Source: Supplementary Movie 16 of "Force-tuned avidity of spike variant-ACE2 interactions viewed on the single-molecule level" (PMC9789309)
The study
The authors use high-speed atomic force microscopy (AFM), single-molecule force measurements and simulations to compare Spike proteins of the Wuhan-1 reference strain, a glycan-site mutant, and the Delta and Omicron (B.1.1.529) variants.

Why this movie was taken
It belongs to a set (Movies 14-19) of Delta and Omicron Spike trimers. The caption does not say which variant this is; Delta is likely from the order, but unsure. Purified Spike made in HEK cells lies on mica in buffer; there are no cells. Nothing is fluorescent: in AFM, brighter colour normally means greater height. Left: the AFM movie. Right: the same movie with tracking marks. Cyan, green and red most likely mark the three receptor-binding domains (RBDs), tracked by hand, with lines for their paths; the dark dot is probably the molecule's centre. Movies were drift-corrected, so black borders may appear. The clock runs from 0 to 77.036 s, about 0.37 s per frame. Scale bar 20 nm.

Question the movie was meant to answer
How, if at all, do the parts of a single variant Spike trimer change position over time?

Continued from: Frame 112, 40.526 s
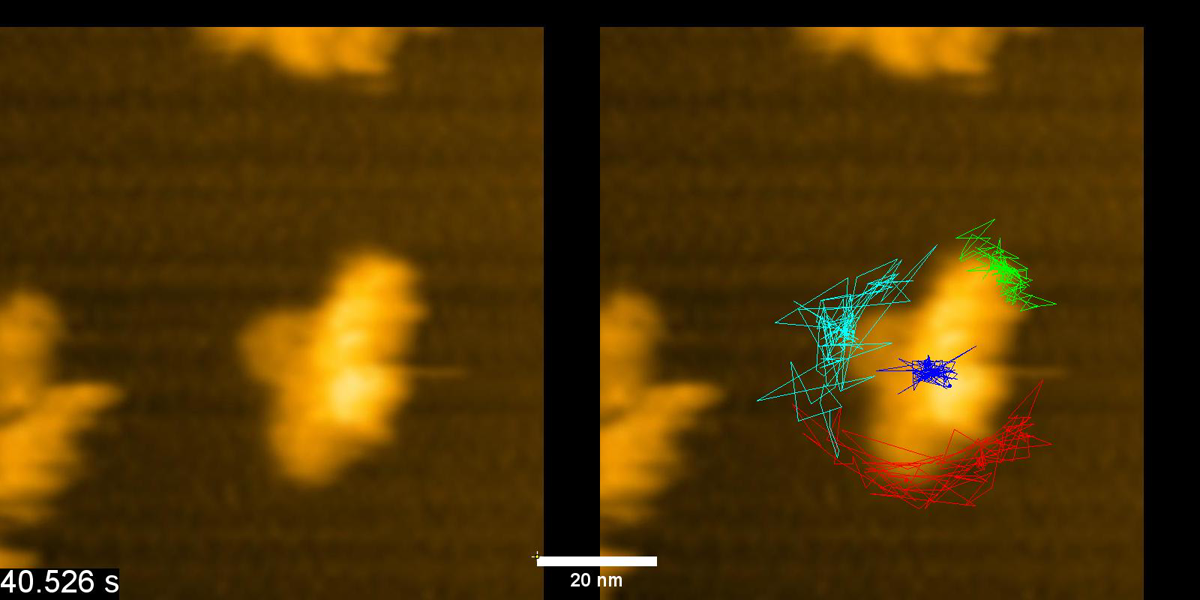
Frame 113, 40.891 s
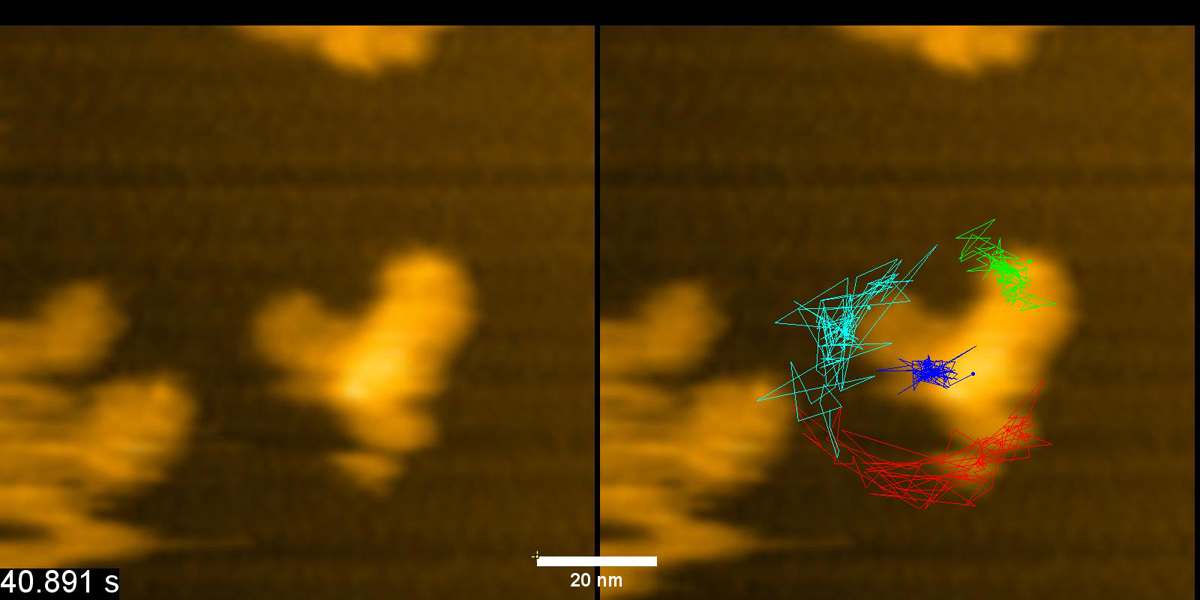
The compact pose lasts less than one frame interval: the trimer opens again as both mobile arms move away from the tall rod. The cyan-marked arm stays in its most-visited region, now a low, rounded lobe on a clearer neck because the green-marked ridge has leaned away from it by about 15°. The ridge and core thus undo much of their earlier upright turn while staying one tall structure. This fits rocking as a unit, though drift during the scan could skew the angle. The molecule's overall shift of about 4 nm is roughly matched by the neighbouring protein, so it is not clear core slippage.

The red-marked arm changes most. Beneath the core there is now a low, attached lobe plus a small piece beyond it, cut off sharply along a scan line. Neighbouring protein is smeared at nearby lines, so the arm probably shifted mid-scan, by thermal motion or a tip push, and was caught in two positions. The gap is therefore weak evidence for separation.

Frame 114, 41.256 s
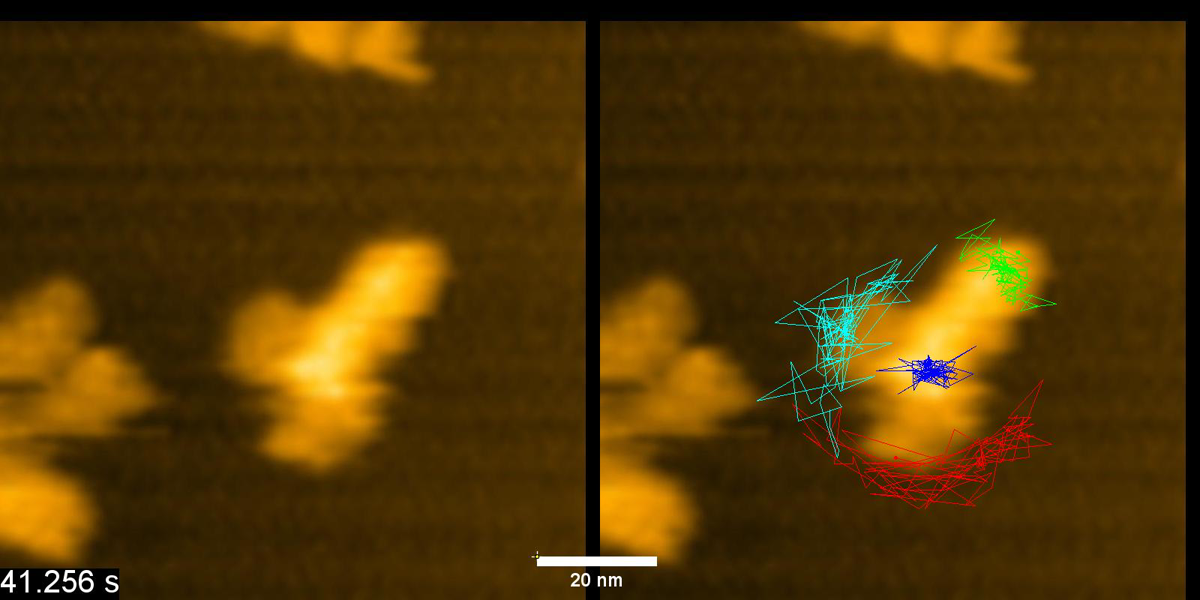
The red-marked arm is one piece again, so the gap at 40.891 s did not mark separation. Its low lobe now joins the core broadly and lies several nanometres closer to the cyan-marked side. This fits a tethered arm caught mid-move in the last frame and then settling farther along its usual arc. The join is still ragged along the scan lines, so the arm or core probably moved during this scan too, and a tip push remains possible.

The core has moved back about 5 nm toward the cyan-marked side, and the green-marked ridge about 4 nm, relative to neighbouring protein. Both lie close to where they were at 38.7 s, so the small slip and upright turn of the last two seconds were reversible. The cyan-marked arm stays in its favoured region, and its neck is now hidden in a broader contact mainly because the core has come closer to it. That need not mean a new bond.

The green-marked ridge and core remain a straight, tall rod, leaning a few degrees farther, which is too little to tell from scan distortion.

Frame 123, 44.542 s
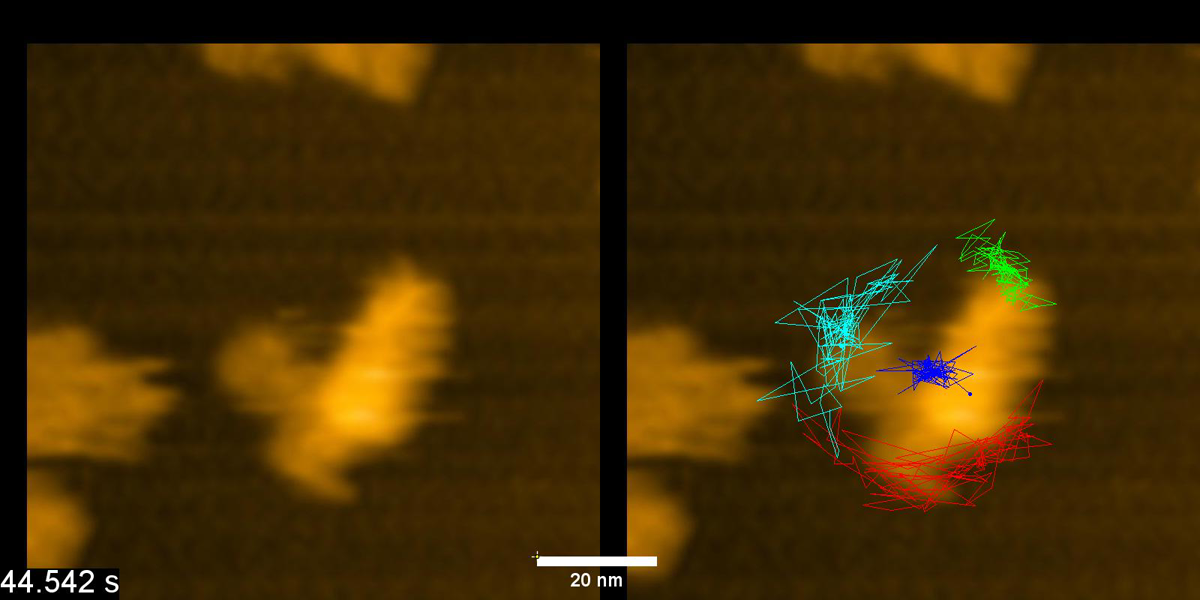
The red-marked arm again swings on a loose tether, and the cyan-marked arm then swings outward from a core that stays in place. At 41.621 s the red-marked arm is a ragged, low smear beneath the core, so it probably moved during the scan. It is a tapered foot by 42.352 s and a rounded lobe on a narrow neck by 43.082 s. The neck dims and smears at 43.447-43.812 s while the lobe stays intact, as expected for a thin S1 connection or one moving mid-scan. By 44.542 s this arm is a low flap folded back beneath the core.

The cyan-marked arm stays beside the core until 43.447 s, then stands apart on a neck. By 44.542 s its tip has swung about 4 nm relative to the core and lies about 2 nm farther out, while core and green-marked ridge move less than 2 nm relative to neighbouring protein. The neck therefore clears because the arm moves, not because the core slips; the larger displacement of the whole molecule in the last frame is shared by its surroundings. The rod, most upright at 44.177 s, is starting to lean back, and its ragged edge allows some tip disturbance.

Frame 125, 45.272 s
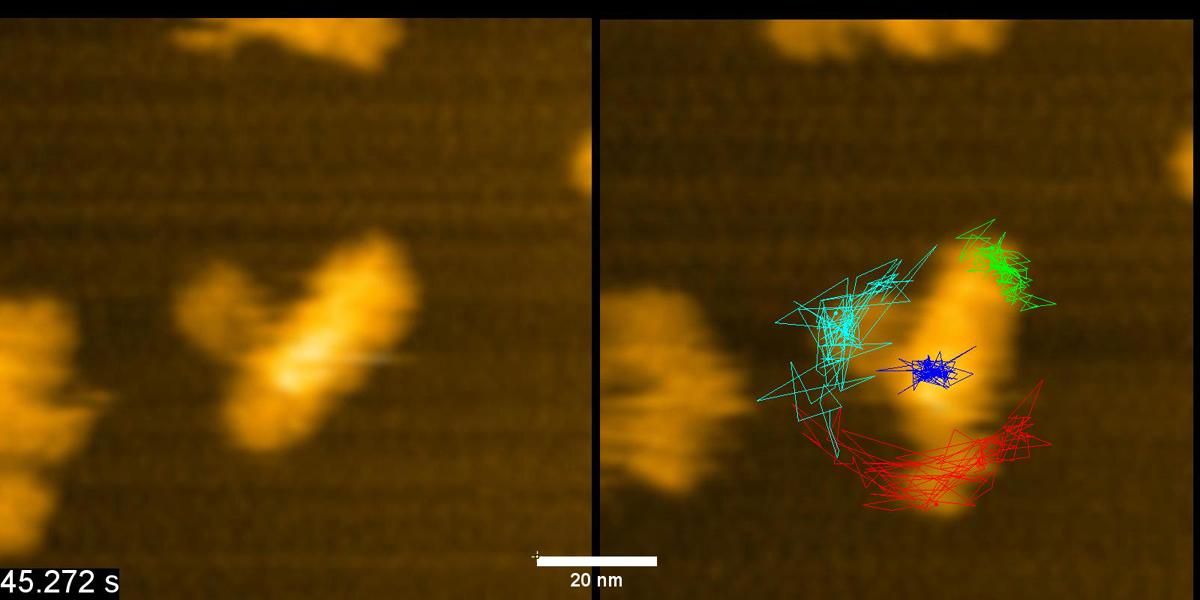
The core end of the tall rod swings toward the cyan-marked lobe while the green-marked ridge stays nearly still, as if the molecule pivots about its best-held part. By 44.907 s the rod has leaned over by roughly 20°, its core end has moved about 5 nm, and its tallest region meets the cyan-marked lobe through a broad bridge instead of a narrow neck. By 45.272 s the rod is slightly more upright again and the core end has moved about 2 nm, so the contact narrows. The lobe keeps its shape and its distance from the core throughout, so the broad bridge probably reflects the rod's turn rather than a new bond.

The red-marked arm changes from a tapered foot to a blunt lobe bent off the core, then lines up with the rod by 45.272 s, forming one nearly straight bar. Because a mobile arm can look continuous with the core, the straight shape alone is weaker evidence for S2 than I suggested. The tracked panel shows a different pose at 45.272 s, so it cannot confirm this alignment.

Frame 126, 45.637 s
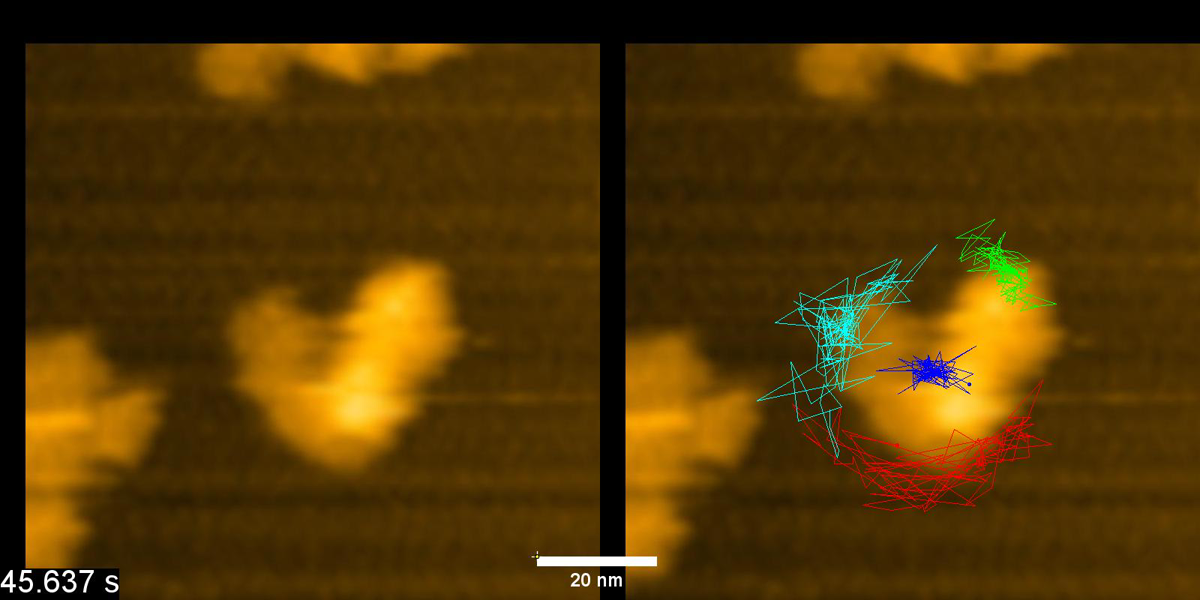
The red-marked arm breaks out of the straight bar it briefly formed with the rod and probably folds into the angle between core and cyan-marked arm. The separate foot at the rod's end is gone, and low material now bridges the core's base to the cyan-marked lobe, making the trimer a compact V. The alignment at 45.272 s was thus a passing pose of a tethered arm, not a fixed structure. The outlines merge, so this could be crowding of S1 parts rather than binding, and the border between the two arms is uncertain.

The green-marked ridge and core stand roughly 15-20° more upright, with two high regions and a slight waist between them, so they may not be one uniform rigid rod. Neighbouring protein shares most of the trimer's sideways shift, so this is not clear slippage. A sharp step crosses the core and lobe near disturbed scan lines, so mid-scan motion or a tip push may exaggerate the change.

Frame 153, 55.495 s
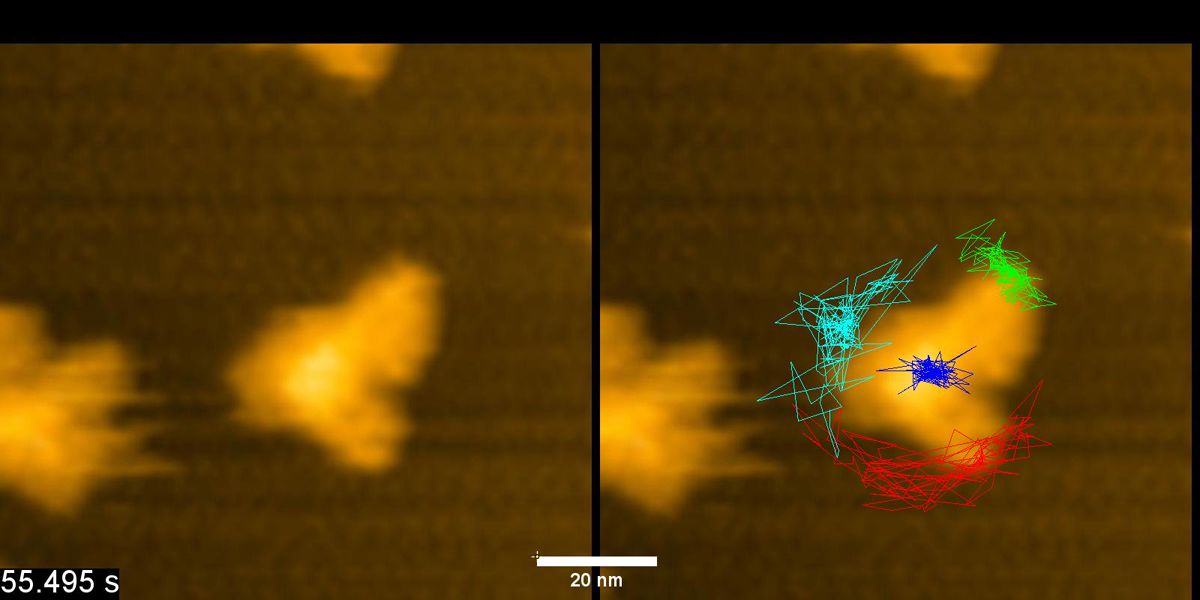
The red-marked arm swings from one end of its arc to the other around a core that holds its place, and the cyan-marked arm then goes through repeated reach-and-retract cycles. Through 47.463-50.384 s the red-marked arm lies toward the cyan-marked side, which supports the fold proposed at 45.637 s. It twice lines up with the rod, and at 48.923 s hangs on a ragged neck. By 52.209 s its lobe is about 20 nm away on the opposite side, so the straight bar is a recurring pose of a loosely tethered S1 arm. It shortens into a broad foot by 55.495 s.

The cyan-marked arm stays near the core until 50.384 s and is a low, hooked lobe at 52.209 s. One frame later it is folded against the core, but it is out again by 52.939 s and stands on a neck at 54.035 s, so neither pose is held for long. By 55.495 s it has merged with the core's flank, probably folded against it, though its outline is lost. The green-marked ridge only rocks, so unequal mobility persists. Neighbouring protein streaked along scan lines shows that tip pushing remains possible.

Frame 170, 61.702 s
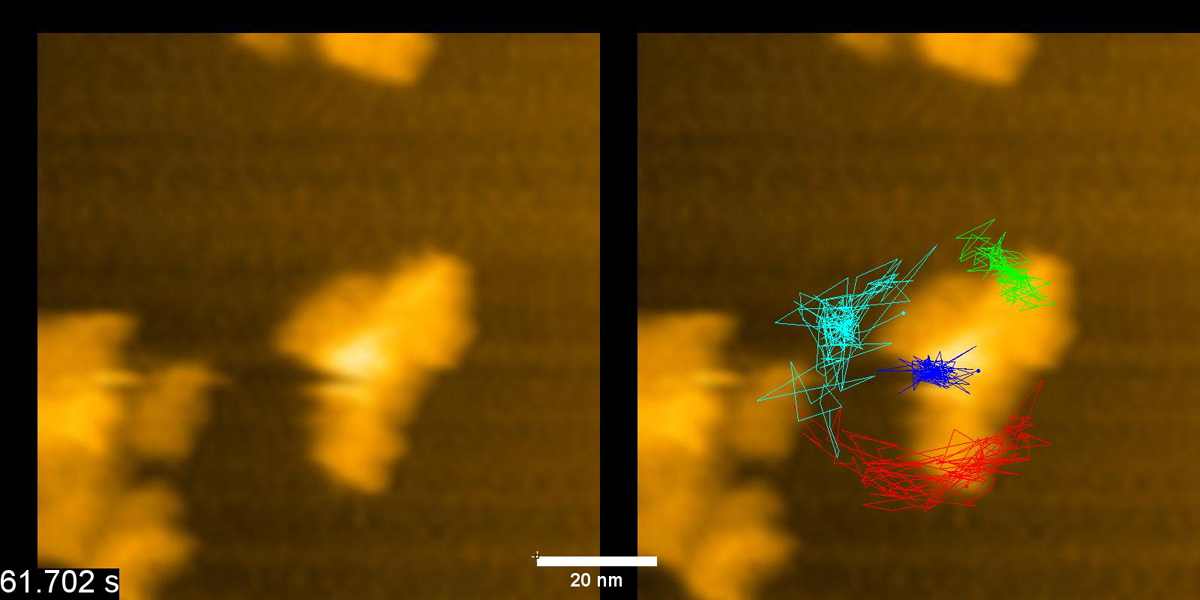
Both mobile arms repeatedly open and fold around a core that holds its place, without clearly widening the ranges they have already explored. The cyan-marked arm, whose outline had merged with the core, stands out as a distinct lobe by 56.590 s, supporting reversible folding rather than loss. It stays low and outstretched, with changing direction, through 59.511 s, draws in by 60.607 s, and now fills the angle between core and green-marked ridge. Its tether probably permits both poses, with weak mica or core contacts briefly favouring one.

The red-marked arm reaches the far end of its arc as a ragged lobe at 57.686 s, shifts back beneath the core by 59.511 s, swings outward again by 60.607 s, and now hangs below as a longer foot. The notch at its neck coincides with streaks across neighbouring protein, so a scan disturbance probably exaggerates the separation. The green-marked ridge only rocks. The trimer's final 5-6 nm sideways shift is shared by its neighbours and the image border, so it is not slippage.

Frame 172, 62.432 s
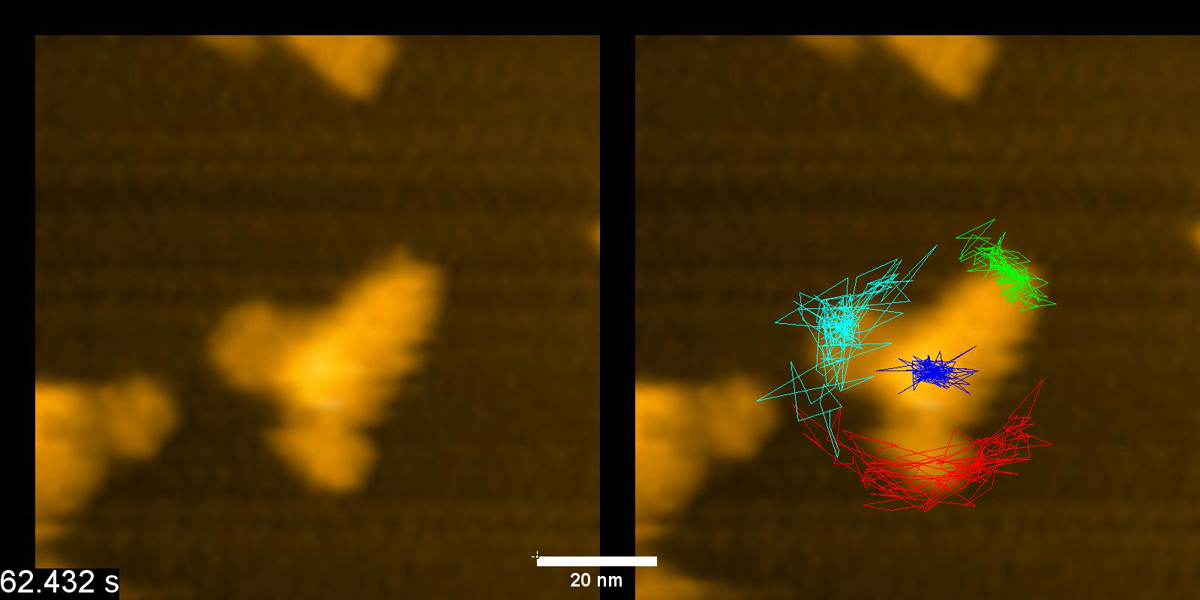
The trimer reopens into a clear three-armed shape as the cyan-marked arm unfolds from the angle between core and green-marked ridge. By 62.067 s a cleft separates this arm from the ridge, and by 62.432 s it is a lower, rounded lobe reaching roughly 5 nm farther from the core than at the start. The compact pose again lasted only briefly, as expected if weak contacts with core or mica are easily broken by thermal motion.

The red-marked arm becomes a smooth, continuous foot at 62.067 s, which supports the suggestion that the notch at 61.702 s was mainly a scan disturbance. It then forms a lower lobe on a narrowed neck, only a few nanometres toward the cyan-marked side. A short streak and ragged edges at that neck suggest motion mid-scan or a tip nudge, rather than a lasting change.

The green-marked ridge keeps its direction, and neighbouring protein shares the trimer's roughly 6 nm sideways shift, so the core shows no clear slip.

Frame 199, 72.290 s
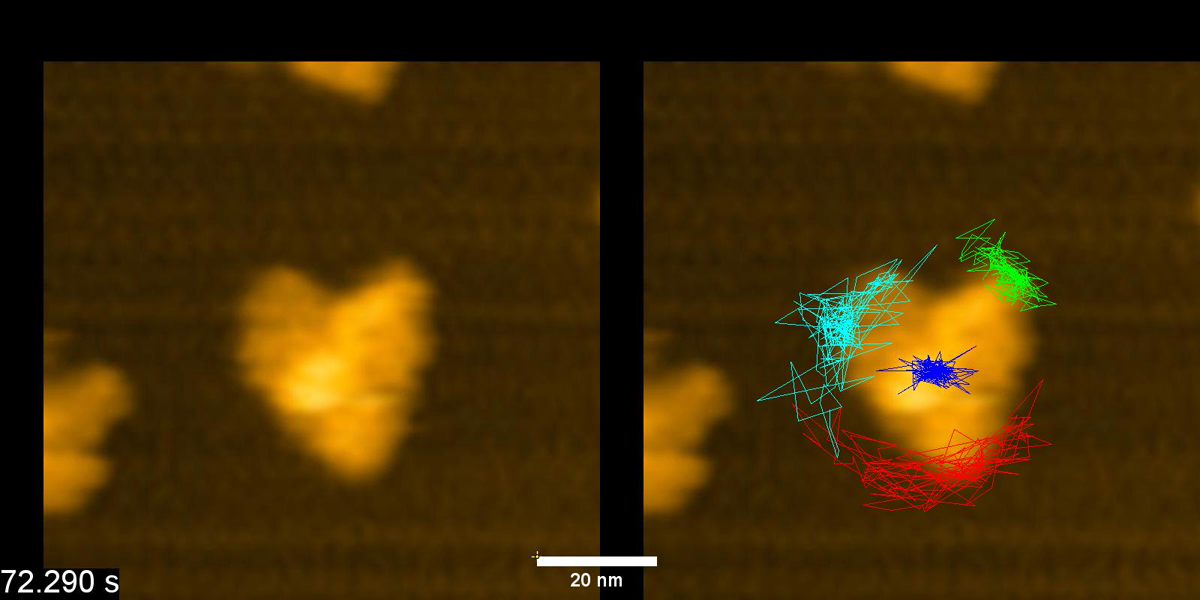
The cyan-marked arm keeps cycling between open and folded poses around a core that holds its place. It swings up beside the green-marked ridge by 64.258 s, moves back out by 65.718 s and reaches away as a low, narrow lobe at 67.178 s. It fills the angle with the ridge by 69.004 s, reopens by 70.829 s, and now joins the core through a broad base, making the trimer a compact heart. Neither pose lasts, so the folded one is probably crowding or weak contact rather than a stable closed state, and it need not be the RBD "down" position.

The red-marked arm stays beneath the core, again lining up with the rod at 67.178 s, then shortens and shifts several nanometres away from the cyan-marked side. The tracks fill in rather than spread, as expected if tethers within S1 limit each arm's reach. The tracked panel repeats an earlier image at several of these moments, but the frames in between show the same sequence of poses.

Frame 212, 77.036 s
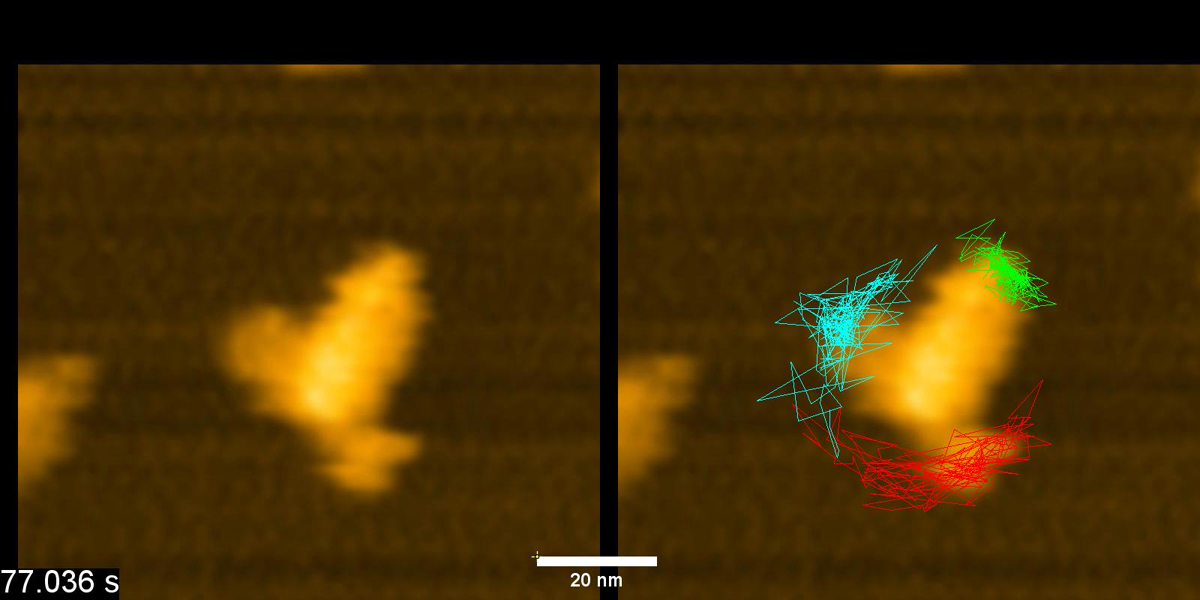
The two mobile arms finish the movie still pivoting around a core that stays put. By 73.020 s the red-marked arm folds against the rod's flank, on the side away from the cyan-marked arm, and stays there until about 74.5 s, making the trimer broad and compact. By 75.576 s it lies out as a low, ragged lobe, leaving the rod narrow again; by 76.306 s it is beneath the core, and now it hangs there as a foot on a thin neck. Meanwhile the cyan-marked arm drops away from the green-marked ridge to the core's lower flank by 75.576 s, then swings back to its favoured region. Ragged edges mean that tip pushing may contribute.

Over 77 s, this Spike repeatedly opens and folds without losing an arm or settling. The tracks show two wide ranges and a narrower one for the green-marked ridge, probably reflecting flexible S1 connections plus unequal surface contacts. Such mobility could help RBDs meet ACE2, but one adsorbed trimer shows neither "up" nor "down" states nor a variant-specific difference.

